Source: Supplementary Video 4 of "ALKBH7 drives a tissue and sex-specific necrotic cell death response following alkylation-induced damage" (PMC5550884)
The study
The authors ask what ALKBH7, a mitochondrial protein, does in the response of human cells, mouse cells and mice to DNA-damaging alkylating agents such as methylmethane sulfonate (MMS).

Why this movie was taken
It is one of six time-lapse videos of live 293T human embryonic kidney cells; the others show control cells with or without MMS and a second ALKBH7-targeted line. The supplement calls this line ALKBH7-sh1; the main text describes CRISPR-edited lines called ALKBH7-sg1 and sg2, so the exact way ALKBH7 was reduced here is unsure. Cells were treated with 1.2 mM MMS in serum-free medium for 1 h (the Methods say 1.0 mM). The frames show a single field, with green signal over a grey transmitted-light image; what the green reports is not stated. The Methods give one image every 20 min; there are 79 frames. No clock or scale bar is visible, and the time of the first frame relative to treatment is not stated.

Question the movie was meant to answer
What happens over time to the shape, number and survival of ALKBH7-targeted cells after MMS treatment?

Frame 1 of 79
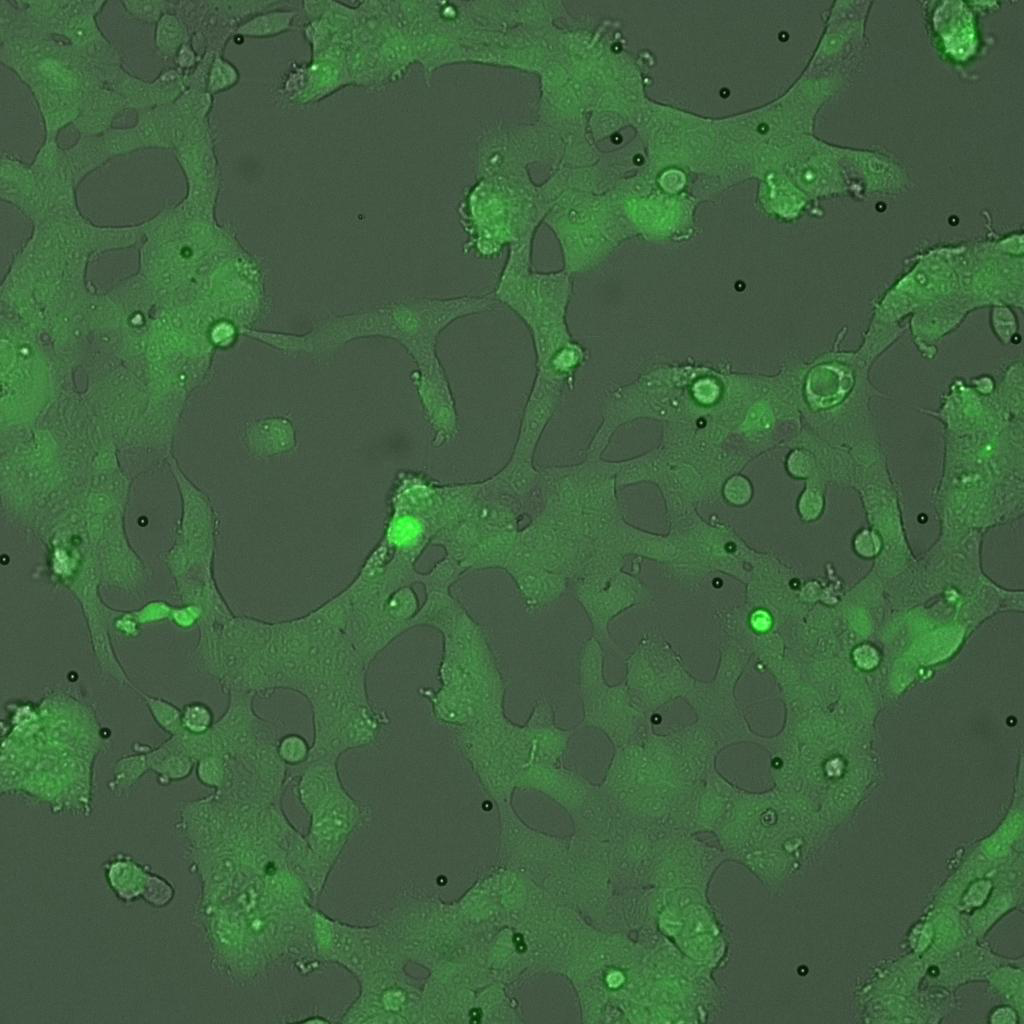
These 293T cells live as a loose, adherent epithelial-like network, held to the dish and to one another by adhesions and an actin cortex under tension. MMS methylates their DNA bases, which base excision repair normally removes. In other work, heavy alkylation overactivates PARP1, draining NAD+ and then ATP, and cells die by programmed necrosis; ALKBH7, a mitochondrial matrix protein, has been linked to the mitochondrial collapse in that death. The experiment therefore asks whether cells with less ALKBH7 keep their shape, membranes and numbers after this damage, or die anyway.

At this point most cells are alive by shape: they are flat and well spread, joined in sheets and drawn into thin bridges around cell-free gaps, with diffuse fluorescence filling their bodies, as expected if the unidentified label is a soluble cytoplasmic reporter. A minority are round, and could be dividing, loosely attached or injured. A few are compact and very bright, probably because they are thicker or carry more label, and some sheet edges are ruffled or blebbed. One frame cannot separate early MMS stress from ordinary culture variation, especially as its time relative to treatment is unknown, but there is no widespread collapse yet.

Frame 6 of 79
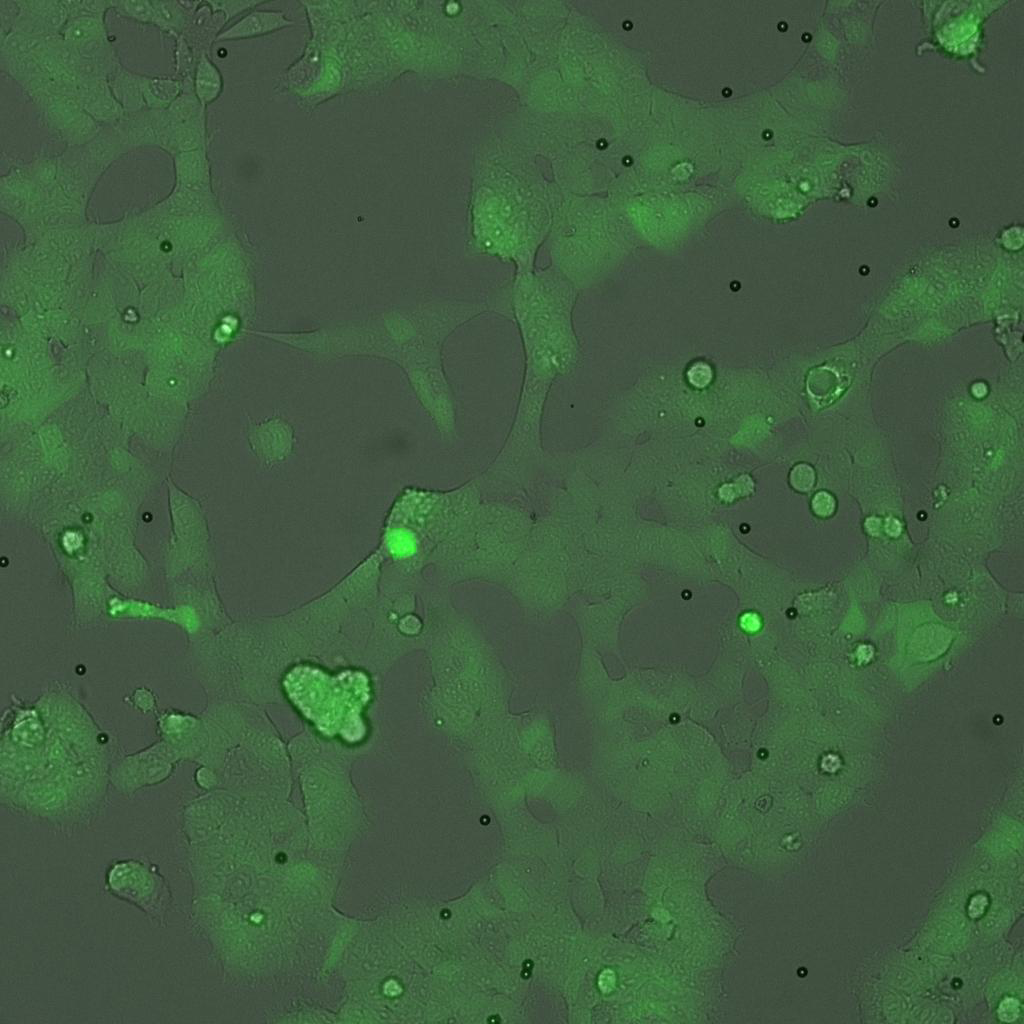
Over roughly 100 minutes the cells spread and divide rather than collapse. Sheets flatten and creep into the gaps, so many small openings in the network narrow or close, and the ruffled, blebbing edges smooth out. This takes working actin, adhesions and therefore ATP, so most cells have not run out of energy. Recovery from medium change or the serum-free hour could drive it, though a slight focus shift may exaggerate the softer outlines.

Several of the round cells I left uncertain were mitotic: at least four each pinch into two within an hour or so, and some daughters begin to settle back. Cells already committed to mitosis probably finish despite methylated bases, since in other work MMS mainly hinders the next S phase; this does not show the DNA is repaired. A few other round cells turn irregular or blebbed, perhaps early death. The large cell clump appears within one frame interval, so it most likely drifted in from the medium and is not local growth.

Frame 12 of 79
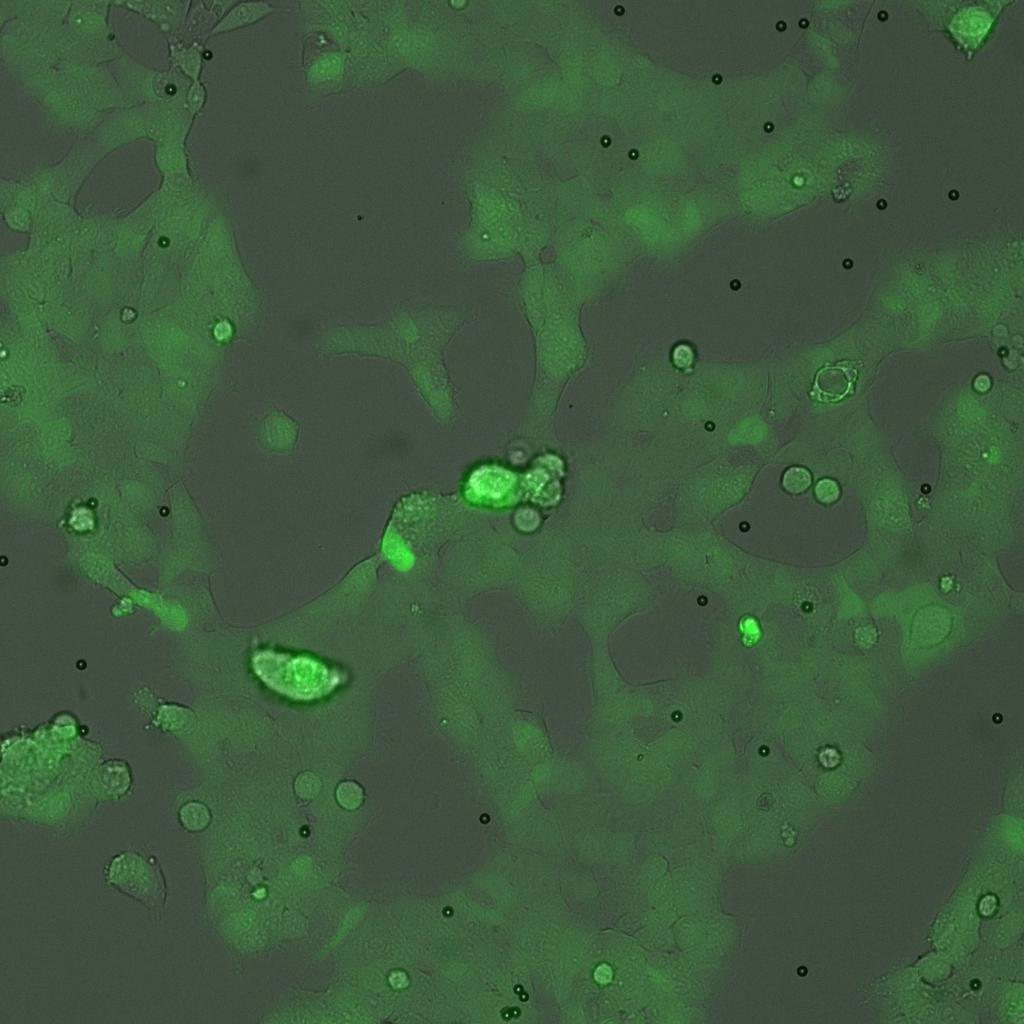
Most cells still keep the sheet intact. They stay flat and joined, and cover slightly more of the dish than two hours before, so they still have the energy for adhesion. This says little yet about protection: in this paper's movies of control cells given the same MMS, most of the layer is also still spread at this stage. Several mitotic pairs from the last note flatten back within a frame or so, which requires rebuilt adhesions and working actin.

Stress is now patchy. Three smooth round cells rise from the lower sheet one after another. They could be entering mitosis, but none has divided yet. Two neighbouring round cells in a gap stay round for the whole interval, too long for routine division, so they are probably arrested or poorly attached. One very bright round cell becomes lobed, suggesting early death, and the elongated cell in the large gap loses its thin bridge to the neighbouring sheet.

The drifted-in clump smooths and compacts, probably through cell–cell adhesion and cortical tension. A second clump appears abruptly, so it too is an arrival, not growth.

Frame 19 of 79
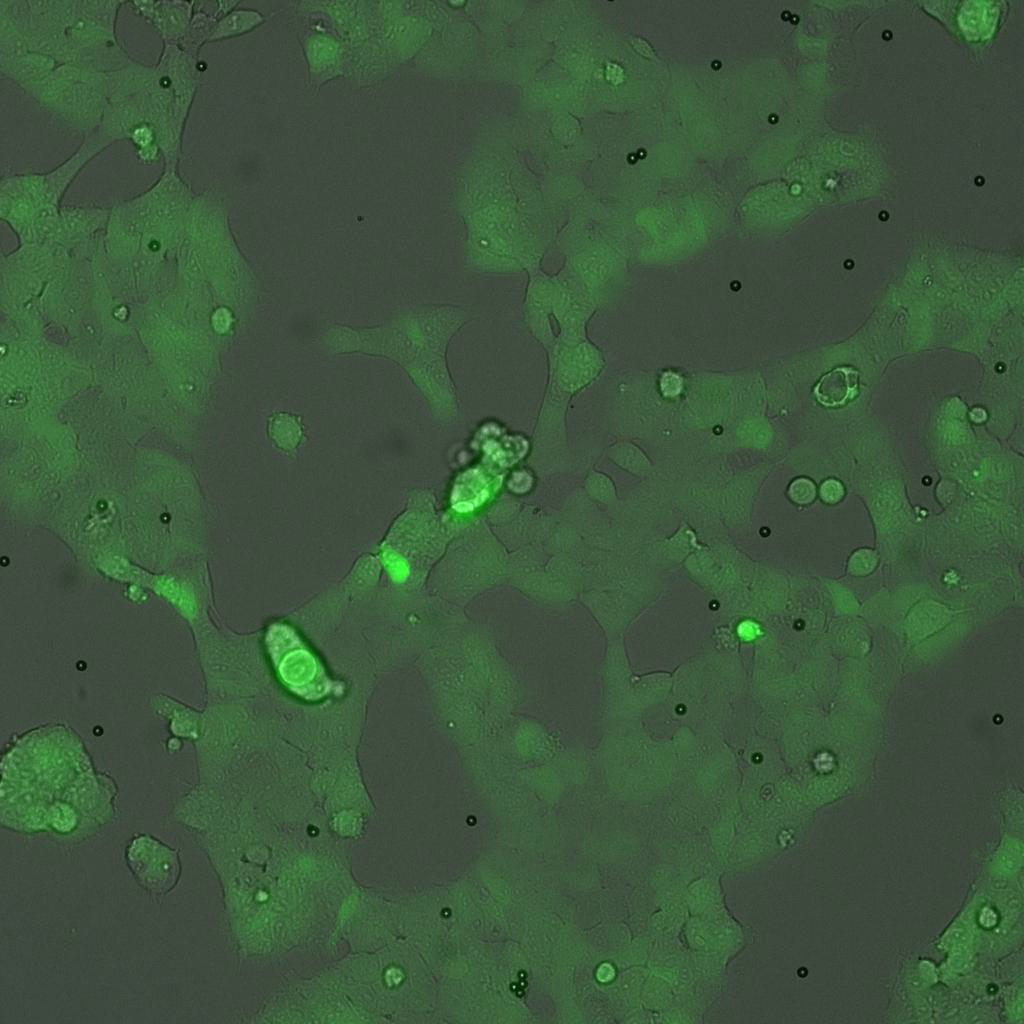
The sheet is still alive and cycling. The three round cells I left uncertain were mitotic: each gives rise to two cells, blebbing as it divides, and over the following hour or so most daughters flatten back into the layer. Completing spindle, cleavage and re-adhesion needs ATP, so 140 minutes on there is still no general energy collapse. In this paper's MMS-treated control fields, sheet edges begin to pull in and round up over about this stretch; here the covered area holds steady. This does not show that the cells entering S phase will cope with their methylated DNA.

Junctions in the network are under some strain. A small opening appears within the central bridge, and the isolated polygonal cell in the large gap rounds up and roughens, either entering mitosis or losing adhesion. The paired round cells remain round and undivided, which strengthens arrest or poor attachment. The very bright lobed cell is now compact and still labelled, but label alone does not show an intact membrane.

The arrived clump keeps compacting into a smooth mass, as living, mutually adherent cells would.

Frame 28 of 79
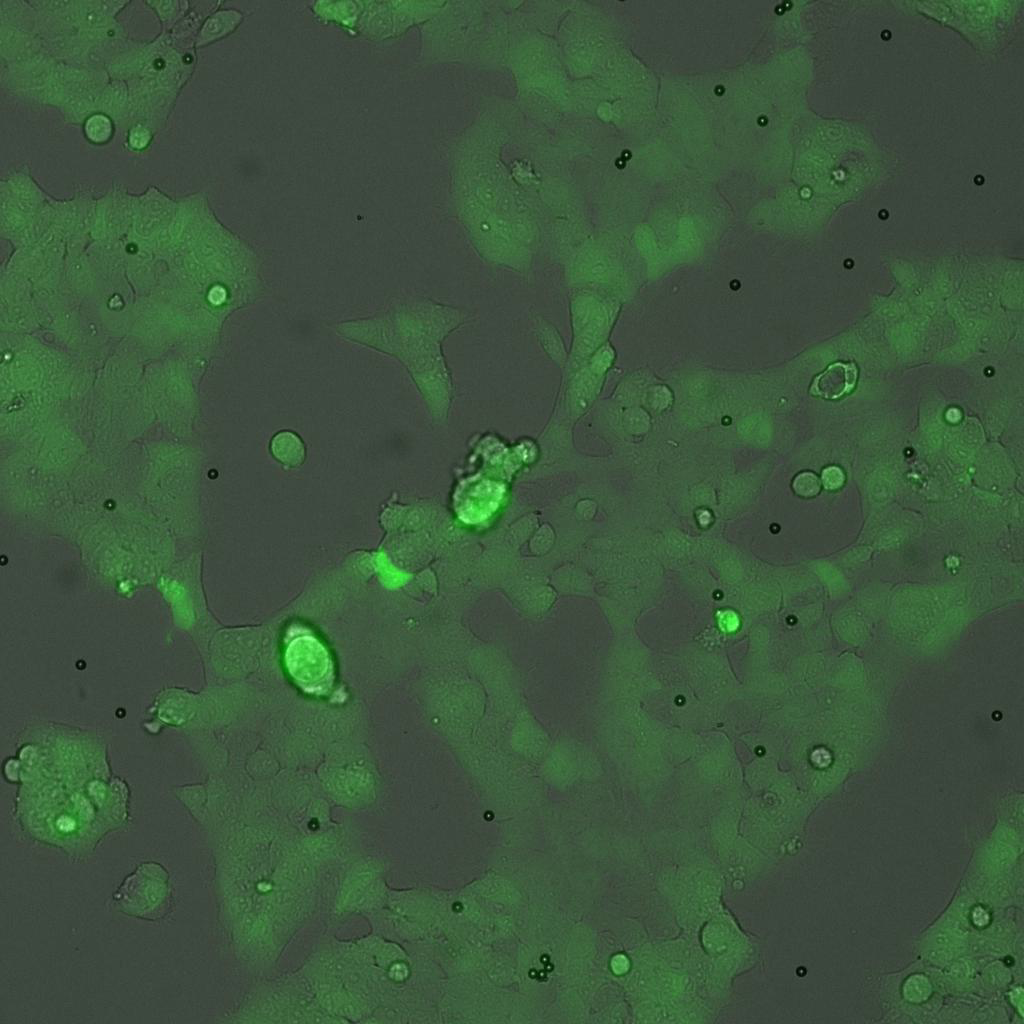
The cells are still alive and dividing after three more hours, and this is where they part from controls: in this paper's MMS-treated control fields, cells round up and retract through much of the layer by this time, whereas here they stay flat and the covered area holds at about half the field. At the lower sheet edge one round cell cleaves into two within about 40 minutes and both daughters settle back into the layer. A bright, rounded cell in the upper sheet also flattens, so adhesion and ATP supply hold in most cells.

The network still loses links. The strands joining the upper and left sheets give way one after the other. The second is a single cell: it lets go of the left sheet, shortens and becomes a smooth sphere within two or three frames, so it either entered mitosis or lost adhesion. The left sheet's freed edge pulls back into points. The central bridge also narrows, through stress or ordinary remodelling.

The isolated cell in the large gap smooths into a sphere but does not divide, so arrest or weak attachment now fits better than routine mitosis. The free-standing colony pushes out round cells, perhaps by mitosis or local injury. The compact, very bright cell still holds its label.

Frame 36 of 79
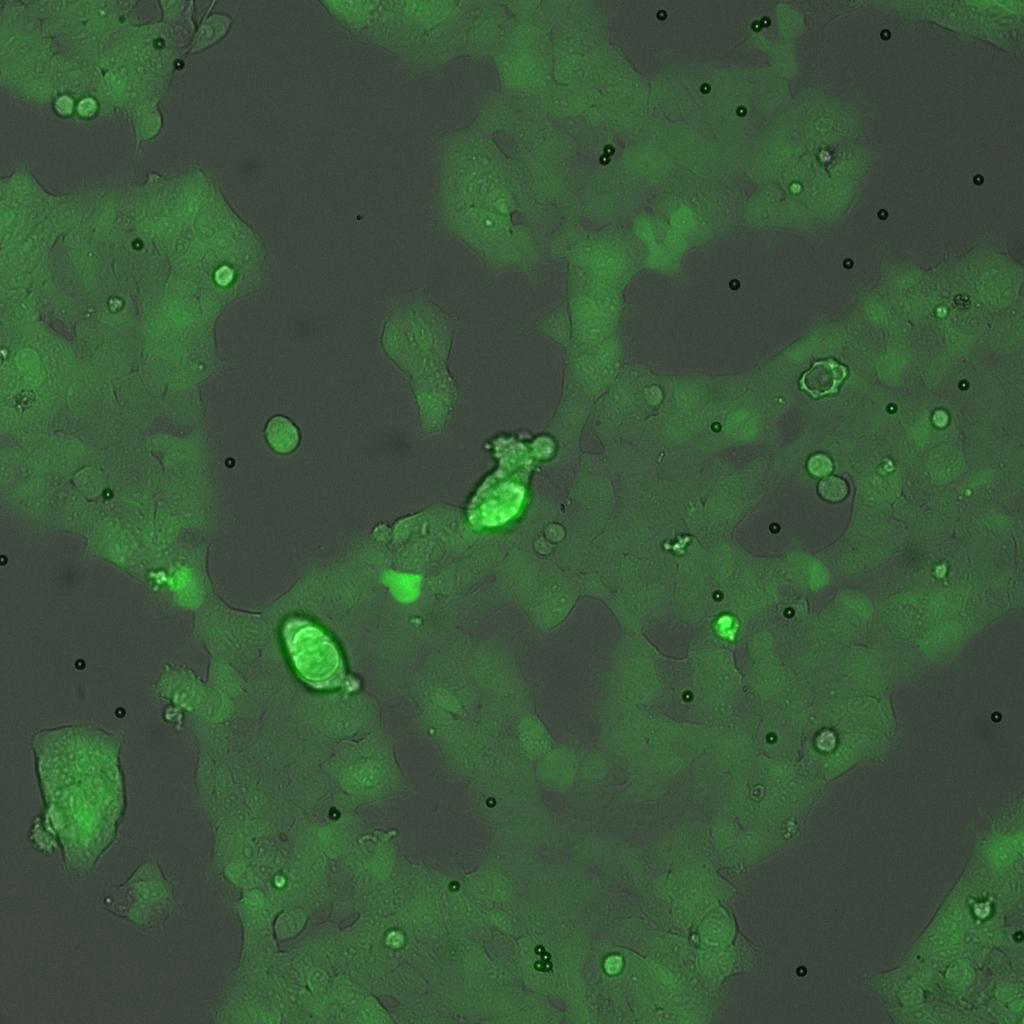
Most cells still keep the sheet alive and repair it. Over about 160 minutes they creep into the central gaps, and the bridge I thought was weakening thickens as its bright, elongated cells flatten in, so its narrowing was probably ordinary remodelling. The free-standing colony reabsorbs most of its bulging cells, smooths and spreads, keeping a little debris on one edge. All of this needs working actin, adhesions and ATP.

The round cell by the upper-left gap was mitotic. It stays round for at least 100 minutes, then splits in two, slower than most divisions here, perhaps delayed by damage. The second strand was therefore lost because its cell rounded up to divide, and not through failing adhesion. Another round cell, in the separate sheet at the lower right corner, splits between successive frames and its daughters flatten within about an hour.

Death remains scattered. A dim round cell in the right-hand sheet crumples into debris, and the compact bright cell carries a small bud; its fate stays open. The three-pointed cells in the large gap retract their processes, while the isolated sphere and the round pair stay undivided.

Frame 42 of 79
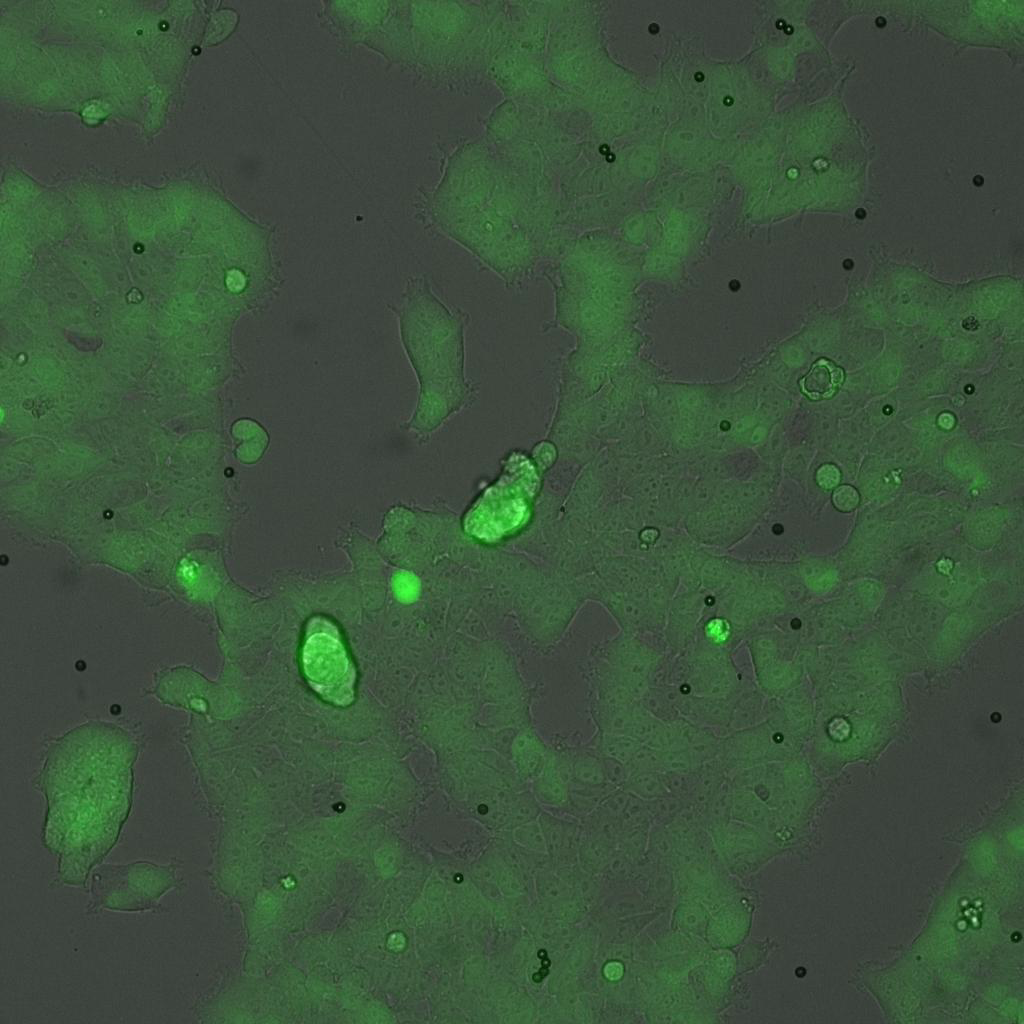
Most cells still have the energy to spread and keep the sheet whole. Over about two hours the left sheet's edge advances into the large gap and the central bridge widens, so the covered area grows again, although the opening around the round pair stays about the same size. Fine spikes fringing the margins fit filopodia or retraction fibres, though a focus change in the last frame probably exaggerates them. The slow-dividing daughters begin settling back.

The isolated sphere stays smooth, then develops a deep one-sided notch between the last two frames. That could be a late cleavage furrow, so permanent arrest now looks less certain; two daughters are not yet separate. The round pair remains unchanged. A very bright lobed cell rounds up, entering mitosis or losing adhesion.

At the left margin, debris moves onto two cells and gathers into compact bodies, perhaps through engulfment by living neighbours, although it could lie on top. One cell in the lower right sheet, already compact and rounded, breaks into small spheres, consistent with apoptosis, so death stays scattered.

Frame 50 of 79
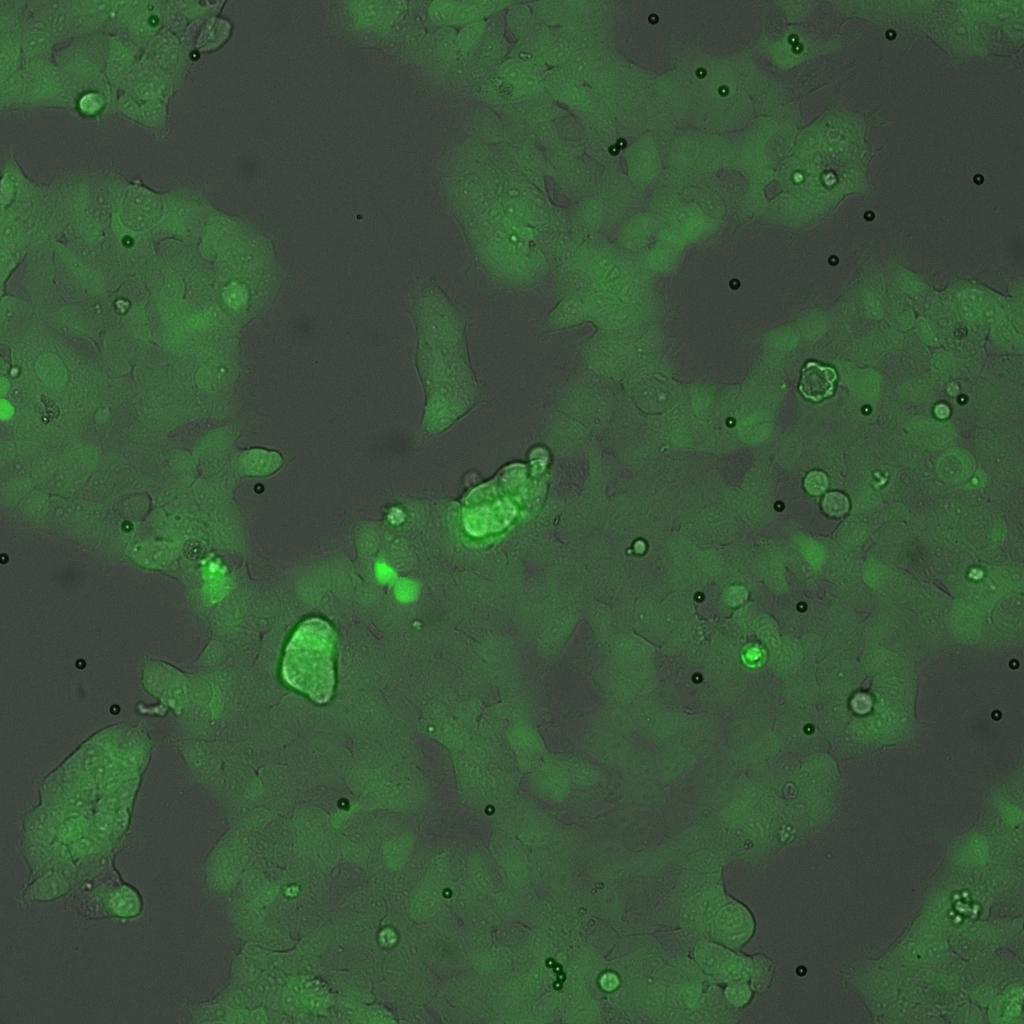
Most cells still have the energy to divide, adhere and close the sheet; the opening around the round pair loses more than half its area. The very bright cell that rounded up was mitotic: it splits between two successive frames, blebbing as it cleaves, and its daughters stay side by side, still compact.

The isolated sphere takes a different course. It is two-lobed for a frame, then over about 40 minutes the notch regresses and it is one round cell again. It then flattens and attaches to the left sheet's edge. A failed furrow or mitotic slippage could leave such a cell with doubled DNA, but a passing cortical distortion or delayed re-adhesion would look the same without a DNA label. Either way, long rounding was not a death sentence.

The arrived clump near the central bridge loosens its compact outline. Nearby, a marginal cell rounds, blebs and becomes two bodies, probably a division: one flattens back at once, the other stays small and blebbed, stressed or failing. The compact very bright cell changes too: its label gathers into a bright core within a paler round rim, as in a dying cell or one inside another. The left-margin debris now protrudes outside its cell, which weakens my engulfment reading.

